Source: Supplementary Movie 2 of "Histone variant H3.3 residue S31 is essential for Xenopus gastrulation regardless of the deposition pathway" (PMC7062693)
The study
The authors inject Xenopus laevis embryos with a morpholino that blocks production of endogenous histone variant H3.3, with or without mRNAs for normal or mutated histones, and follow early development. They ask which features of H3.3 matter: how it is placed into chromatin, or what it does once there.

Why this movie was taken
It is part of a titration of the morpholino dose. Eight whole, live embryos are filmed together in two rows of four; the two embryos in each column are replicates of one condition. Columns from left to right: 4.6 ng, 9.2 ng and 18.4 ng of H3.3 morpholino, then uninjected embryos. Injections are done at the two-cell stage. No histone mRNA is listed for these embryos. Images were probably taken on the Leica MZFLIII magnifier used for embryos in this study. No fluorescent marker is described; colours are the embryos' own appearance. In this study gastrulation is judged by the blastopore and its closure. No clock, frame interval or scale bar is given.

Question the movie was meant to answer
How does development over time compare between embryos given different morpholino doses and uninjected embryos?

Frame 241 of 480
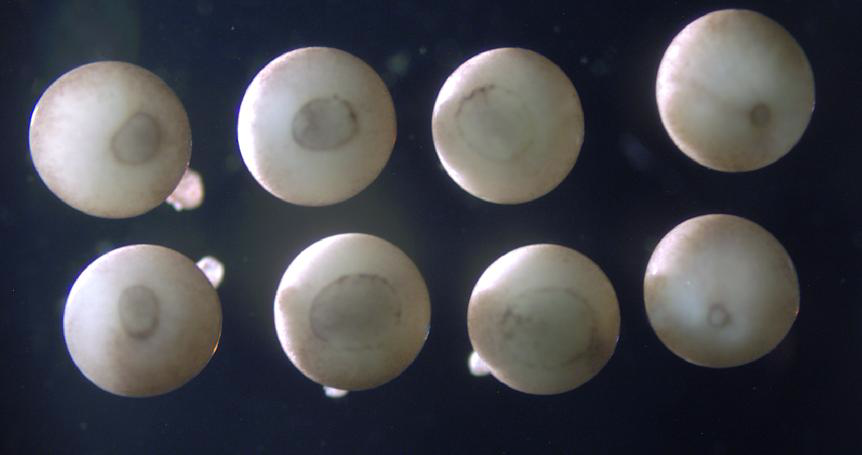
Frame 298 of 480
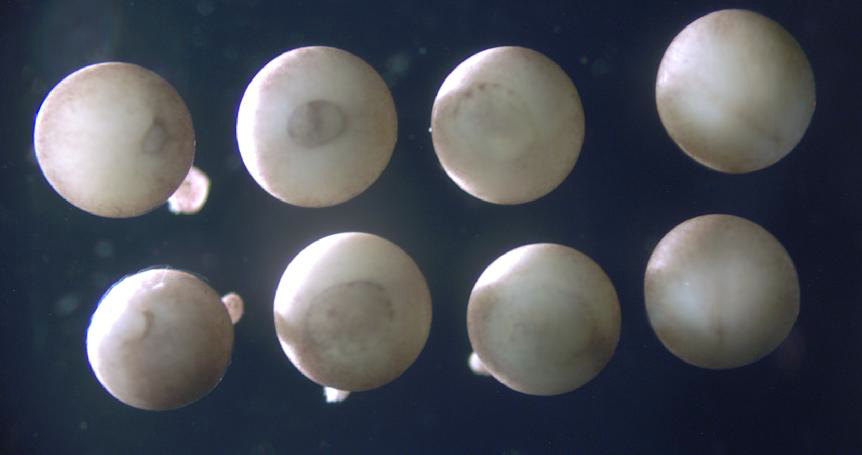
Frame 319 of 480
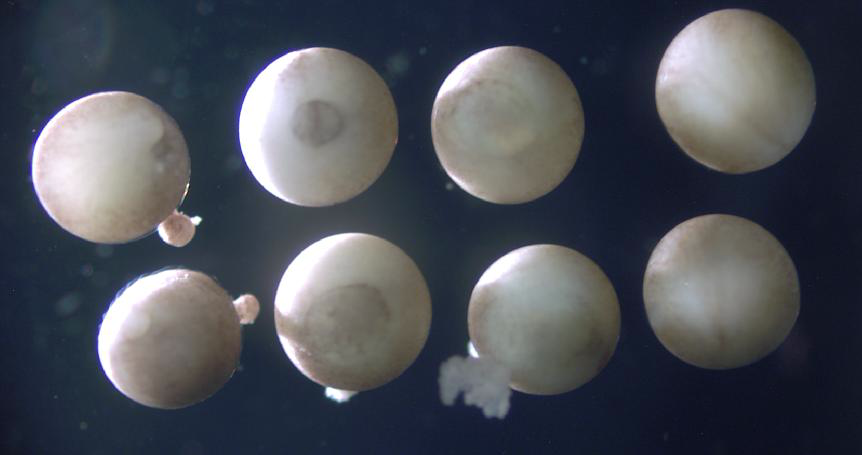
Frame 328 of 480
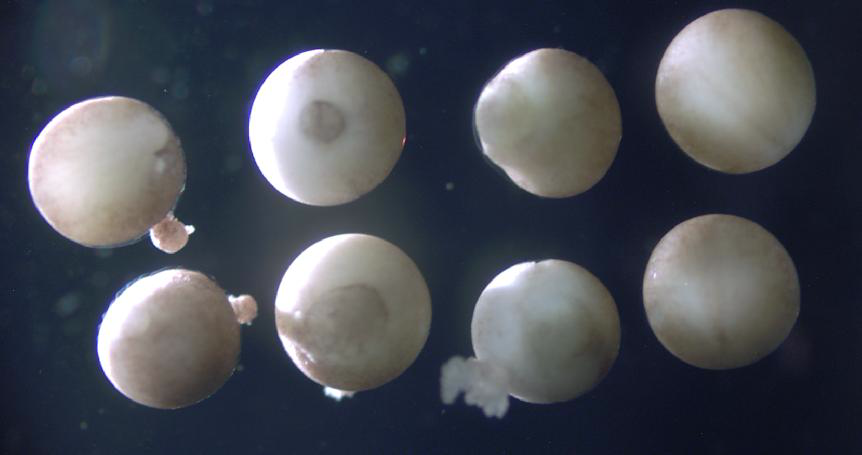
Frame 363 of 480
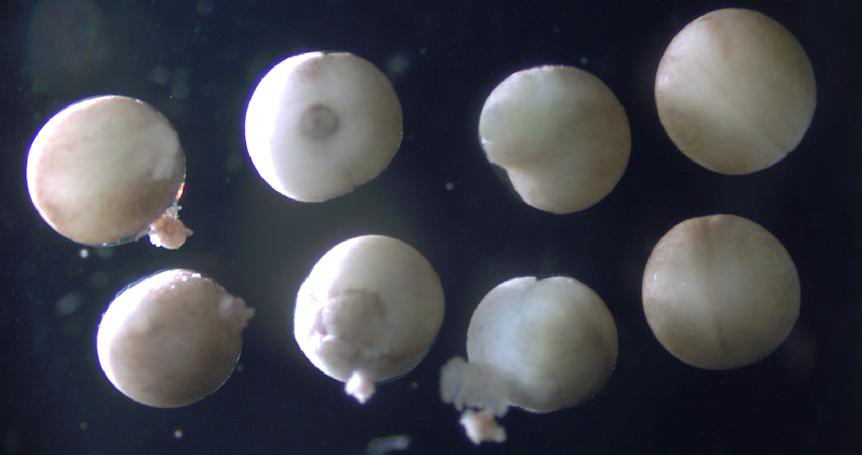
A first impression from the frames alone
Every injected embryo loses volume within one short window, whatever its dose. Frames: one 4.6 ng embryo shrinks from about frame 277. Its replicate follows by about 319, one 9.2 ng and the unblebbed 18.4 ng embryo by 328, and the last 9.2 ng embryo by about 343. Uninjected siblings keep enlarging and start forming a midline. Blebbed and unblebbed embryos both shrink, and the lowest dose goes first, although that dose closes best. Inference: gastrulation delay is roughly graded, while collapse looks more like a timed, all-or-none event. A shared developmental time could matter, for example when a long-lived maternal barrier or adhesion protein is no longer replaced, or when rising internal fluid pressure meets a weak epithelium. Injection damage or morpholino toxicity is an equally live explanation.

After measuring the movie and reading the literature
All morpholino-injected frog embryos deflate after gastrulation
All six frog embryos injected with the H3.3-blocking morpholino, and neither of two uninjected siblings, suddenly lost most of the size they had gained or more around the end of gastrulation, probably by leaking internal fluid, but the cause is untested and the lowest-dose pair went first.

The needed controls come first: there is no control morpholino, cavity dye, osmolarity test or death marker in these movies. The event can be described; its cause cannot be settled.

Frog embryos swell as they take up water. All eight do so here, and the six given H3.3 morpholino swell to 1.11-1.14 times their starting area. Then 6 of 6 shrink, while 0 of 2 uninjected embryos do, by one rule applied to the whole movie. One falls from 1.133 to 0.992 in eight frames and leaves a thin clear arc, probably its envelope. Four of six end within 3% of their starting size, one loses twice what it had gained, and one regrows at about the control rate. Escape of accumulated fluid through a leak explains most of this. Cells were already outside five of six, and one spilled material just before deflating. The fluid and the leak were not seen.

The reader called it one short window, whatever the dose. The better measurement says otherwise. The 4.6 ng pair lose 2% at frames 279 and 287; the four higher-dose embryos at 318, 318, 320 and 324. The second group is strikingly tight, and I looked for a shared jolt: uninjected siblings show no jump in position, focus or area, only flicker in the light. But doses sit in fixed columns with two embryos each, so neither dose nor a clock can be claimed.

Movie 1 also cuts against a simple H3.3 story. A rescued embryo, whose blastopore nearly closed, deflates by about 9-15% depending on the fit. The morpholino-only embryo breaks up earlier without overall shrinking. The mRNA-only embryo shows only a small transient dip, so the rule is not clean there. Toxicity could explain the rescued embryo; so could fading mRNA, which the authors mention.

The paper draws morphants as 'open blastopore, embryo death', scores healthy embryos at stage 12 and reports shed, TUNEL-positive cells at neurula stage. I found no size or collapse timing, but Supplementary Fig. 1c was not supplied. The nearest paper opened describes sudden, osmotic break-up of dying Xenopus embryos at an earlier stage. What remains new is a measured deflation and its order in six embryos. I read it as a new case of a known kind: leakage from a dying or damaged skin, with the specific timer idea unlikely.

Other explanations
1. Injection damage or non-specific morpholino toxicity, as a substantial contributor: about 45%. For: no control morpholino; blebs in 5 of 6; the rescued Movie 1 embryo deflates; documented control-morpholino side effects. Against: the mRNA-only injected embryo survives without lasting loss; 67-75% (Fig. 2b) of morpholino + wild-type H3.3 embryos are scored as properly developed at stage 12 versus 5-11% of morpholino-only; the lowest dose goes first, opposite to simple dose toxicity. Authors say rescue drops later because mRNA is unstable, so the rescued embryo settles neither side.

2. H3.3-specific, dose-independent timer: about 8%. For: 4 of 4 higher-dose embryos within 7 frames. Against: 4.6 ng pair earlier; different timing and mode in Movie 1; no protein or barrier data.

3. Shared external disturbance: about 7%. For: the same 7-frame group and brightness flicker at 301-305. Against: tested, uninjected embryos show no jolt, focus or area step. A medium change felt only by weak embryos is not excluded.

4. Premature normal archenteron emptying through the blastopore: about 5%. Normal release is after stage 20; these blastopores are open at an earlier stage. Leak through an unsealed blastopore is possible.

5. Rotation or segmentation artefact: under 3%.

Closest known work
Nearest opened: PMC2733083 (passages). Xenopus embryos dissociate abruptly at a set stage through a death programme and lyse osmotically; hypertonic medium protects. Same: sudden, timed, osmotic failure. Differs: midblastula/early gastrula, other triggers, whole lysis rather than deflation.
PMC7062693 (source; passages): same embryos, death and closure defects; no deflation found.
Szenker 2012, Cell Rep: NOT opened, seen only as quoted in a check: apoptotic, shed cells in H3.3 morphants at neurula stage.
PMC10182286 (passages): healthy fluid release through the blastopore after stage 20; differs in stage and control.
PMC5861998 (passages): control morpholino side effects in X. tropicalis; no deflation in passages read.
PMC3374811 (passages): alpha-catenin depletion; nothing on deflation found.
Left as new: the measured deflation curve and onset order in 6 H3.3 morphants, and regrowth of 1.

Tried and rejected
Global-threshold segmentation: merged or lost two embryos. The first script returned nothing. Onset rule without bleb masking missed 4.6 ng top and put others at 276-330; replaced by one bleb-masked rule. My earlier statement of 'four of six inside 15 frames' is replaced by 4 of 4 higher-dose within 7. Common jolt, focus or duplicate frames: tested, not found. The 2% rule applied to Movie 1: not clean, all three embryos show some transient drop; only the rescued one has a large one. Absolute time: no clock. Statistics on dose: not meaningful at two per dose in fixed columns. Literature searches gave no deflating H3.3 morphants.

